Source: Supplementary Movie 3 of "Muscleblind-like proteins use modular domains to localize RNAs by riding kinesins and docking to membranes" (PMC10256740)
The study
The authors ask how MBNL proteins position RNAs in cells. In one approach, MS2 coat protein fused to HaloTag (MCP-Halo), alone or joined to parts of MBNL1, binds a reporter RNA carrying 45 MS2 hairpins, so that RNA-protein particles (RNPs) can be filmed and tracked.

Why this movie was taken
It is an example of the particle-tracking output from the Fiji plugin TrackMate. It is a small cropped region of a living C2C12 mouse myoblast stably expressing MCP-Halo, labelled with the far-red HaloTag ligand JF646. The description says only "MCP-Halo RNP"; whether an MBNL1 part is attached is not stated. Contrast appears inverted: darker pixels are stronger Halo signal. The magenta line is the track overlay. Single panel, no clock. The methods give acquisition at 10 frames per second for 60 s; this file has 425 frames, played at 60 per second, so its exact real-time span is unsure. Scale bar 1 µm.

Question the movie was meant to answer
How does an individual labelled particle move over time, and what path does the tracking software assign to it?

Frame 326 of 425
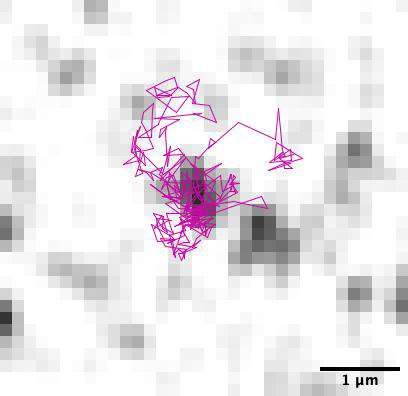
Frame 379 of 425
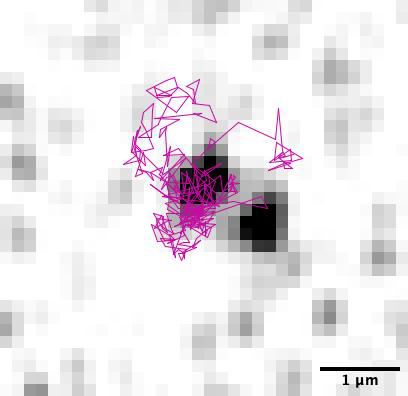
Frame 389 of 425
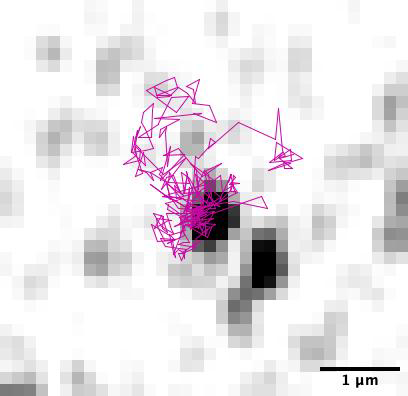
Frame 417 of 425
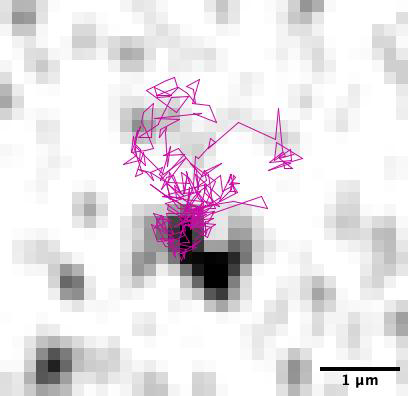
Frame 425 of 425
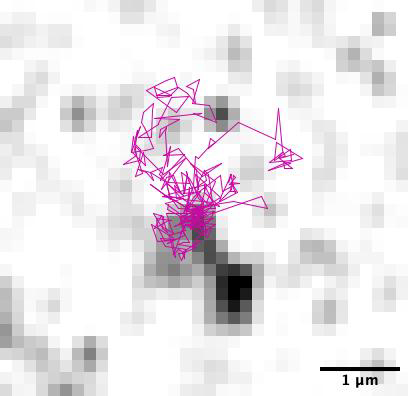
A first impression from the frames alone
The two neighbouring RNPs may move in step near the end, on a nearly constant bearing. Seen by eye in the sampled frames: between 379, 388, 400, 412, 417 and 425 the two puncta make mostly similar shifts. Both move roughly 0.45 µm the same way from 379 to 388. Both then turn back together (400 to 412), shift the same way again (412 to 417) and partly reverse together (417 to 425). The neighbour stays on the same side in each sampled frame while the gap stays near 0.65-0.95 µm. Two independently diffusing RNPs should not share reversals. This revises the notes, which judged from changing separation that the two do not move together; a slack link, a shared moving compartment, local flow or stage drift would allow both. Agreement is weaker along one axis at 412-425 and weaker overall before 379, so a late onset is possible. There are only a few intervals, and their positions are rough.

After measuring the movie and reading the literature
Two RNA particles drift together briefly, perhaps by chance
In one pair of neighbouring RNA-protein particles, over the last 47 frames of one movie, slow shifts were shared but frame-to-frame jitter was not, and chance explains this slightly better than a physical link.

This concerns one pair of RNA-protein particles, in one episode. Two decisive tests could not be run: a distant particle in the same field, which would exclude drift, and an organelle label, which would show a shared support. One test came out against the claim: from frame to frame the two particles are uncorrelated (r 0.03).

The first reader saw the particles share shifts and reversals. After recovering the original 0.15 µm pixels and fitting both spots in every frame, three of five sampled intervals in 379-425 show similar displacements overall; the other two agree on one axis only. The bearing ranges over 9-92 degrees, so it is not nearly constant.

What agreement there is, is slow. Over nine frames r is 0.53, and over twelve 0.56. The distance between the particles almost stops spreading: its mean squared change is 0.38 of the independent expectation at lag 9. In image axes it lies in y (0.77), not x (0.03). Centroids and removal of weak frames give the same answer. Rendered images show that the fitting adds no correlation and recovers a true tether.

Several measurements speak against coupling. In 326-378 the same pair is anticorrelated (-0.48), and over 100 frames r is about zero. The first half of the window is negative once its mean drift is removed. None of 11 close mobile pairs in Movies 4 and 5 matches it; one dim pair comes near on correlation alone and probably suffers link errors.

Chance is not a perfect account. Independent walkers give this r in 3.2% of scanned series and this separation ratio in 0.4%; when required to stay close, 1.3% and 0.3%. Distant mobile pairs give 1.6% and 0.4% of overlapping windows. None of these figures corrects for a window chosen by eye among many features.

Stage drift is less likely: Movie 5 nuclei move at most 0.006 µm over 50 frames in three panels and 0.125 µm in the fourth, against about 0.4 µm with reversals here.

The source paper's Fig. 6 and the passages I read analyse single particles, not pairs. The nearest opened paper, PMC10008531, reports mitochondria sharing lateral movement with microtubules; two RNPs doing so would be the only new part.

Verdict: the co-drift is a sound measurement in one pair. Its cause is undecided: about 55% chance, 35% transient coupling. The next step is lag-resolved correlation of many close pairs in full fields with an ER or microtubule label.

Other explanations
1. Transient local coupling (shared membrane, filament, flow, or slack link). About 35%. For: separation MSD is almost flat from lag 3 to 12 (0.104, 0.106, 0.097, 0.119 µm²) while each particle's own rises from about 0.06 to 0.165; sliding windows strengthen to the end. Against: all the items listed for chance, and agreement weaker than a synthetic tether with 0.09 µm jitter (recovered r 0.79 ± 0.08). Missing test: organelle channel, cannot be run here.

2. Stage or whole-cell drift. About 7%. Missing test first: the parent field was not found in Movies 4/5, so drift in this file is not excluded. Against drift: Movie 5 nuclei move at most 0.004-0.006 µm over 50 frames in three panels, 0.125 µm in the fourth; the pair moves about 0.4 µm with reversals and was anticorrelated earlier. Movie 4 drift was not measured. The third spot at the lower-left edge is clipped and inconclusive.

3. Fit or overlap artefact. About 3%. 10 rendered independent series: bias -0.02 in r, localisation error 0.031 µm; centroids agree.

4. Common focus or illumination flicker: brightness r -0.13 in 379-425, no support.

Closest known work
Nearest opened: PMC10008531 (passages). Mitochondria and neighbouring microtubules show strongly correlated lateral movement, read as transmitted filament jitter. Same: neighbours sharing motion through mechanical contact. Differs: organelle and filament, both imaged, Xenopus melanocytes. What would be left as new: two separate RNPs about 0.8 µm apart sharing slow motion; that is one unproven episode here.

PMC4764586 (opened, passages): co-moving beta-actin mRNA and ribosomes. Differs: partners colocalise (<3 pixels).

PMC6125338 (opened, passages): vesicle fluctuations in fibroblasts; discards neighbours that come within 500 nm; no pair correlations in the passages read.

PMC10088059 (abstract listing only): ER contact sites regulate membraneless organelles; a possible carrier, no test of pair motion.

PMC10256740 (source, opened in passages): membrane anchoring by the MBNL1 tail; the construct in Movie 3 is unstated.

None of the nine searches returned a paper on co-movement of two separate MS2 RNPs, judged from titles and abstract openings.

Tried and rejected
Linking in checks failed from blank pixels under the overlay; fixed in a check, results discarded. Looking for Movie 3 inside Movies 4/5: single-frame matches 0.58-0.79 at inconsistent places and times; rotated or flipped crops not tried. Shared brightness flicker: none. Overlap bias: none. One Movie 5 pair ('+MBNL C-terminus +MS2' panel) with r up to 0.63 in 35-frame windows, ratio 0.59 there: dim, link errors likely (my judgement), third particles 1.4-2.8 µm away r -0.21 to 0.32; not counted as a repeat. A check failed on a library argument; rerun in a check. The synthetic-image part of a check failed; rerun in a check.

